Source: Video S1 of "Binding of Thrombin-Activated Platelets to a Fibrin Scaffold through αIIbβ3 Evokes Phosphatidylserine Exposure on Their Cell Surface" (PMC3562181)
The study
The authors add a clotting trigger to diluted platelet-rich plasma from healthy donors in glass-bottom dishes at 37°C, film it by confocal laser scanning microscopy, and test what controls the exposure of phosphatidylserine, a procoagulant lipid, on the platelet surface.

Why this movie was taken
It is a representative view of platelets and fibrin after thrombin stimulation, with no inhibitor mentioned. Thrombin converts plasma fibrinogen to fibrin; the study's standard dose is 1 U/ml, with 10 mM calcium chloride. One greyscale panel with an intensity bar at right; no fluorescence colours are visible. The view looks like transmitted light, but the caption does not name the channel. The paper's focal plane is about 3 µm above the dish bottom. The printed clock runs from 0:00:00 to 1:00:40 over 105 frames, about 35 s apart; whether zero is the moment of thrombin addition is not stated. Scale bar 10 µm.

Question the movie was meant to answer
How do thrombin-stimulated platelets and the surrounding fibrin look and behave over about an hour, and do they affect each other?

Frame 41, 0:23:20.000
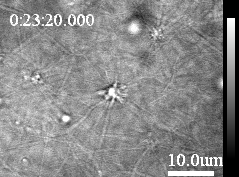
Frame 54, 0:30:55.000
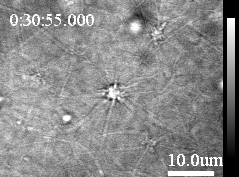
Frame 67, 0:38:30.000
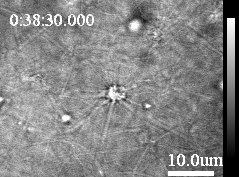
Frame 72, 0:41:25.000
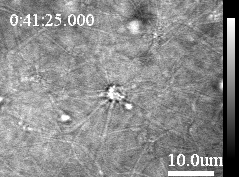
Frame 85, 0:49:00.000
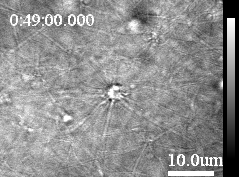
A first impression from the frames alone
Mechanical collapse comes before visible ballooning. Seen: the lower-right platelet loses its dense body at 22:45 and a pale ring is noted from 25:05. The central body opens by 52:30, a faint ring appears around 53:05, and a sphere about 3 µm wide is present by 55:25. The order is the same at both sites. Established: procoagulant platelets can balloon after sustained high calcium. Inference: cortical or adhesive failure may release the membrane to swell, so loss of contraction would be an early step of the procoagulant transition and not a result of swelling. Two cells is a small sample, and a thin ring may be missed when small.

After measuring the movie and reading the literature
A platelet drops its fibrin grip, then balloons
In one movie with four platelets, one lets its fibrin fibres spring back and then visibly swells out a bubble; two others show the same order less clearly, and the fourth shows a bubble without a measurable release.

The causal test cannot be run on this movie: it has no calcium or phosphatidylserine signal, one plane and 35 s sampling. What can be tested is the visible order, in four platelets.

The central platelet is the clear case. Between frames 89 and 91 the fibres around it move outward, to 3 px on the left and about 1 px on the right. Frame 90 keeps the old layout above row 70 and shows the new one below row 76, so the release fell inside its scan and was quick. The body opens in frame 91, and an edge leaves it and advances about 2.7 µm over five frames. Steady growth from the body argues against a stray vesicle. The balloon rows of frame 90, imaged after the release, hold no measurable edge.

The lower-right platelet loses its body in step 39-40 with outward motion just at the null 99.9% level, and its ring is clear from frame 44. Its growth is not established by the tracker. The left platelet follows the same order faintly at frames 46-48; the flow there does not centre on the cell. The top platelet gains a ring near frame 62 without measurable recoil. So the order is seen in three of four, clear in one, and tracked growth in one of four.

Other measurements weaken a general rule. The recoil measure also peaks where no event was identified: the top cell at step 102, the lower right at step 10, and most strongly at the lower-left image edge in step 80-81. The left-side fibres had jumped toward the central cell by frame 84 and returned at frame 90, so part of that recoil undoes an earlier shift.

The order, grip lost and then balloon seen, is supported for one platelet and suggested for two. That lost grip causes swelling is untested. One calcium rise with a fast output (calpain-driven integrin closure) and a slow one (ion and water entry) explains it with known parts and agrees with the paper's traces, calcium before annexin. Blocking myosin elsewhere removed traction without changing procoagulant formation.

The source paper partly has it: its legend says contraction is followed ultimately by blebbing, with no recoil or timing in the passages and Figs 1, 3 and 4 that I opened. Figs 2, 5, 6 and S1-S2 were not opened. The paper carries an Expression of Concern. The nearest paper opened is the review PMC7062866; what is left as new is the visible recoil and its short lead over the balloon.

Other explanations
1. Mechanical or cortical failure lets the membrane swell (the first reader's idea). Fits the order; untested. Against: blebbistatin removed traction without changing procoagulant platelet formation (PMC10877441). About 0.2.
2. Swelling or rupture starts first, too small or out of plane, and breaks the grip. Not excluded; no in-plane edge before release at the central cell. The top platelet, ring without release, fits this or an independent process. About 0.15.
3. Vesicles drift into focus. Disfavoured at the central cell by steady growth from the body. Not excluded at the lower right and left, where the tracker first sees the edge at or near its final position. About 0.05 for the central cell, 0.2 for the others.
4. Stage or focus jump. Disfavoured: local, opposed motion and a static upper half in step 89-90. Movement of a released body in z could exaggerate its loss of contrast.
5. An external tug. Left-side fibres had jumped about 2-3 px toward the central cell by frame 84 and returned by about the same amount at frame 90, so a source at the left edge could contribute. It does not explain the motion to the right and upward, or the collapse of the body. Fibres at the lower right keep moving up toward the central cell after frame 40, so the central cell's pull adds to that displacement.

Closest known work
Nearest opened: PMC7062866 (passages), review: sustained calcium, calpain, αIIbβ3 closure and ballooning in phosphatidylserine-exposing platelets. Same two outputs; no timing on fibrin in the passages. Left as new: the visible, abrupt fibre recoil and its short lead over an emerging balloon in one platelet, with weaker support in two.
PMC5668372 (opened, passages): single platelets pull fibrin and 'do not release the displaced fibers'; the movie shows late release.
PMC5459805 (opened, passages): ballooning follows peak calcium in aggregates in plasma; no fibre mechanics in the passages returned.
PMC10877441 (opened, passages): traction lost, procoagulant formation unchanged.
PMC6012506 (opened, passages): remodelling preceded by sustained calcium; no fibrin release.
PMC7998474 (opened, passages): clot contraction and platelet position.
PMC12283144 (opened, keyword search): no match.
PMC3650371, integrin closure in procoagulant platelets: could not be opened.

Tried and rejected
Field drift and spliced frames as the cause of the central recoil. Unrestricted edge tracking locked onto the body; replaced by a baseline-subtracted tracker. The ring matched filter is unreliable before frame 94 and is used only for final size. Sustained inward pulling before release: -0.035 px/frame (central) and -0.078 (left), but +0.004 at the lower right, so it is not shown there; the left cell's field stays inward afterwards (-0.053), so release there is not sustained by this measure. Best-fit recoil centres lie 19-31 px from the cells; for the central cell this follows partly from the split scan. The earlier statement that the central recoil exceeds every other value is withdrawn: step 80-81 (0.97 px near the lower-left edge) was excluded from the null and is larger.

